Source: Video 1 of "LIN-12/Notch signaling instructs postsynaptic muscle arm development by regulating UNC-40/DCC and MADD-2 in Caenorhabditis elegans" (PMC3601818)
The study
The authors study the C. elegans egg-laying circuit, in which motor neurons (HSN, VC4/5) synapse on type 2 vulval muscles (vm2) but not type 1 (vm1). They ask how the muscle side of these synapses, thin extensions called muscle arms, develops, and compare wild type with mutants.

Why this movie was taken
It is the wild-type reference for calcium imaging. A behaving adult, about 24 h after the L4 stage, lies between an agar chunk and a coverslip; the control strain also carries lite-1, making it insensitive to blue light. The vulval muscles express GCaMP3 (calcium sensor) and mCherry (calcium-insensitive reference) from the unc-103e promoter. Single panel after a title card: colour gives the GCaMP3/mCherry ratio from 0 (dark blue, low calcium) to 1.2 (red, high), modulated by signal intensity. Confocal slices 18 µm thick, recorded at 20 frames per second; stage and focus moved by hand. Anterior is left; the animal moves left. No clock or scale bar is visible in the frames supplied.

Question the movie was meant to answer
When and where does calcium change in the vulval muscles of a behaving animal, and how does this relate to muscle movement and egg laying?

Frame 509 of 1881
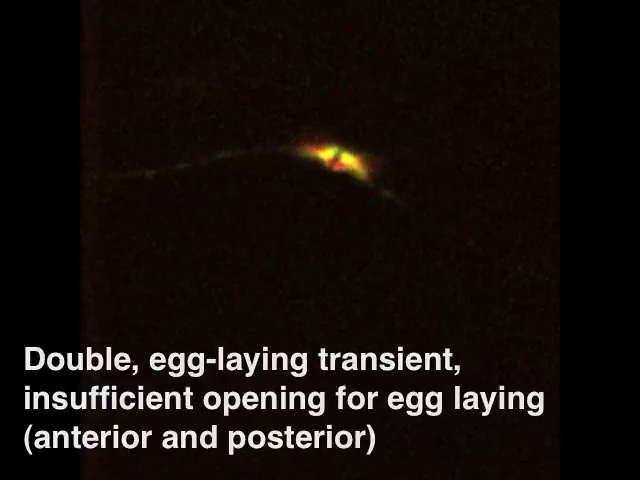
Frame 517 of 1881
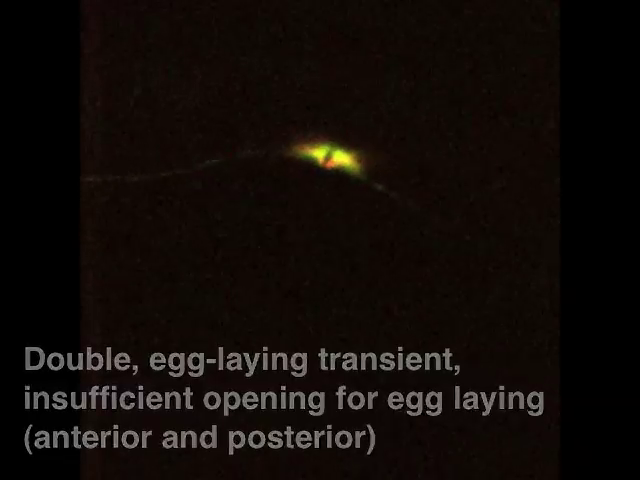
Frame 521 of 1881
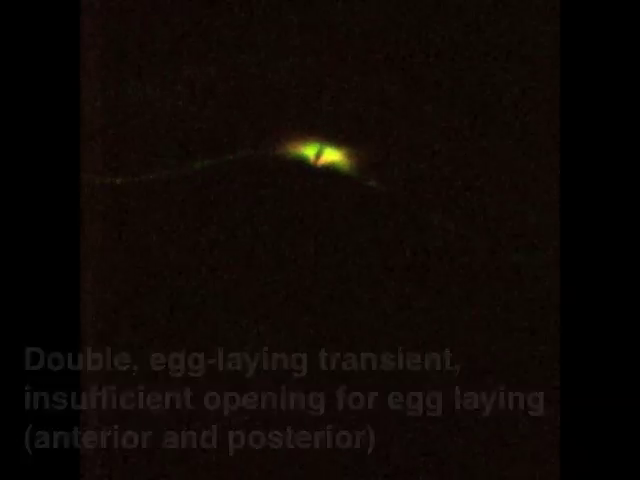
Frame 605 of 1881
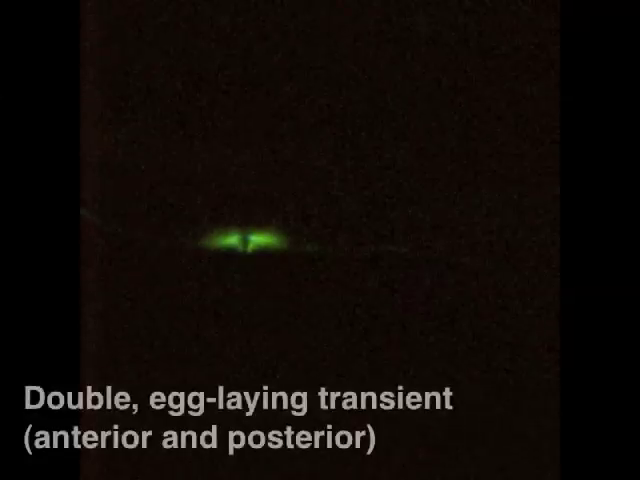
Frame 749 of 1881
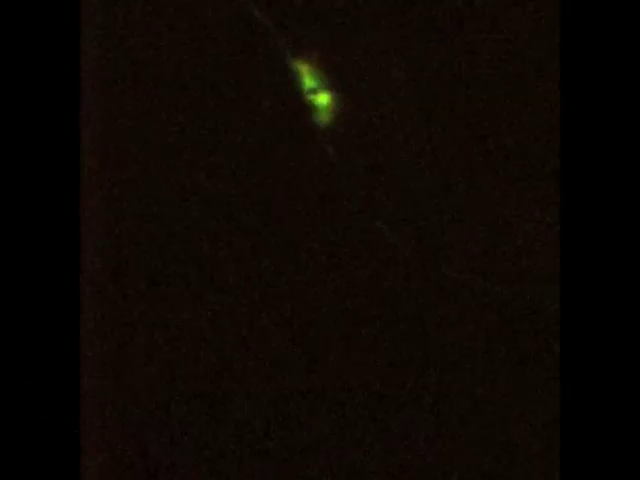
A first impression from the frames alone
The degree of opening does not follow peak calcium. Seen: near-maximal calcium in both groups at 461 to 485 only about doubled the gap. A similar ratio opened it four- to fivefold at 701, and a lower ratio opened it three- to fourfold near 1697. The authors label the first event as insufficient opening. Inference: the balance of vm1 and vm2 recruitment, the direction of pull, egg position or posture may set success. The sensor or display may also hide differences at the top of the scale.

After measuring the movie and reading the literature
Same muscle calcium, but only sometimes an egg
In one worm, a near-maximal calcium pulse in the egg-laying muscles opened the vulva only partway and laid no egg, while a slightly stronger and a weaker pulse each opened it wider and laid an egg; the authors' own label and graph already show this.

Three limits come first. Eggs are invisible in this movie, vm1 and vm2 cannot be separated, and there are only three strong wild-type events, all from one worm. Cause is therefore untested.

The first reader noted that the first strong calcium transient opened the vulva least although its calcium was near the top of the scale. The rank is right and the size overstated. Hue read back through the colour bar peaks at 1.10, 1.11 and 1.01, with maximum gaps of 15.5, 26.5 and 20.5 pixels. So one of the two egg-laying events had less calcium than the failed one and opened wider; the other had slightly more. Fig. 2E agrees: about 235, 245 and 188%. Fold increases are unreliable because the resting gap is near the resolution limit, and contrast varies with threshold.

Across wild type and apx-1, 4 of 4 labelled egg events reached at least 19 pixels and 2 of 2 strong failures at most 15.5. In two of the egg events the last widening is an abrupt spike, as if an egg were forcing through. In the third it is weak, and in the fourth the vulva widened gradually, so stronger muscle pull remains possible.

Why did the first event fail? Asynchrony is unlikely: lag was zero in 3 of 3. A vm1/vm2 imbalance cannot be judged. Posture differs: at its calcium peak the failed event lay in a ventrally concave bend, the two successes nearly straight or slightly convex. In apx-1 the two egg events were convex and the failure concave, by eye, though that failure was also one-sided. Against posture, the first event was almost straight at its widest moment and still did not open fully, and it held most of its gap into the bend. Lack of a ready egg, or low pressure, fits at least as well.

None of this is a surprise in print. The movie labels the first event as insufficient opening and Fig. 2E plots it without an egg mark, though the text read does not discuss it. Later work shows that egg-laying transients fall earlier in the body bend (PMC5142809), and that muscle calcium can be similar with and without egg release, with pressure powering expulsion (PMC12633729). What remains is a weak hypothesis that bend phase matters at equal calcium. It needs brightfield, many wild-type events and separate vm1 and vm2 sensors.

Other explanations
1. Egg position or internal pressure: no ready egg, or too little pressure, in E1. Fits the published two-component model; eggs are invisible here, so untested. About 0.4; overlaps the egg-passage account and can act with posture.
2. vm1/vm2 balance: not separable. Near/far ratio is alike at similar gaps in E1 (457: 1.00/1.08) and E2 (689: 1.03/1.10), but E3 differs (1689: 0.95/0.94). That does not isolate vm1 or vm2; cannot tell. About 0.15.
3. Anterior-posterior asynchrony: against. Best lag 0 kept frames in 3 of 3 wild-type events; mean A-P difference 0.035 (E1), 0.032 (E2), 0.116 (E3, which laid). About 0.02.
4. Saturation or slightly lower calcium in E1: possible for E1 against E2 (235 against 245%), not for E1 against E3 (188%). About 0.1 as the whole explanation. Slow GCaMP3 decay contributes to the lag between closing and colour loss (established knowledge).
5. Focus or rotation hid a wide gap: against for gross changes. About 0.05.
6. The extra width is stronger muscle pull, not an egg: cannot be told apart without brightfield; about 0.25, and favoured by the gradual widening in apx-1 197.

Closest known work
PMC3601818 (source, opened in passages): same event labelled and plotted; no gap or posture measurement.

PMC12633729, Medrano et al. 2025 (opened in passages), the nearest: with direct optogenetic muscle stimulation, peak calcium did not differ significantly among recordings grouped by sorbitol level and egg release (Fig. 6H), yet animals on high sorbitol laid about half as often; concludes that contraction is insufficient when hydrostatic pressure is disturbed, and that opening and expulsion are two components. Same: calcium amplitude alone does not decide egg release. Differs: osmotic manipulation and stimulation, no gap width in the passages read.

PMC5142809, Collins et al. 2016 (opened in passages): egg-laying transients are about fourfold larger than twitches; they occur earlier in the body bend, when adjacent muscle is more relaxed, with twitches delayed about 45 degrees toward ventral contraction. Same: phase differs between success and failure. Differs: strong failures at matched calcium not treated in the passages read.

What is left as new: only the gap widths and the untested idea that phase matters at equal calcium.

PMC12714348 (opened for passages): an imaging protocol, not informative. PMC11800740 (Yan et al. 2025, vulval opening) could not be opened. Collins & Koelle 2013, Kopchock 2021 and Medrano & Collins 2023 known only through citations.

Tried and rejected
Claim that all egg events share a plateau and spike: withdrawn; clear in 2 of 4, weak in 1, absent in 1. 'Equal pre-spike gap' in E2 and E3: picked from a continuous rise, so descriptive only. At equal rising ratio the events are not equally open (ratio 0.9: 11, 8.5 and 15.5 px in E1, E2, E3). Absolute-brightness gap: changes with calcium brightness. Fold change over rest: resting gap too small. Anterior-posterior lag: 0 in 3 of 3. Near/far and upper/lower ratio split as vm1/vm2 proxy: too coarse. Axis turning rate as curvature: moderate agreement with cord fit (Spearman -0.51); against resting group separation it gave only 0.12. Cord curvature against resting separation gave -0.41 (287 autocorrelated frames, so the p value is not meaningful). lin-12 before about frame 650: ratio and gap spikes (up to 25 px near 550) judged to be tracker failures on captions, ignored.

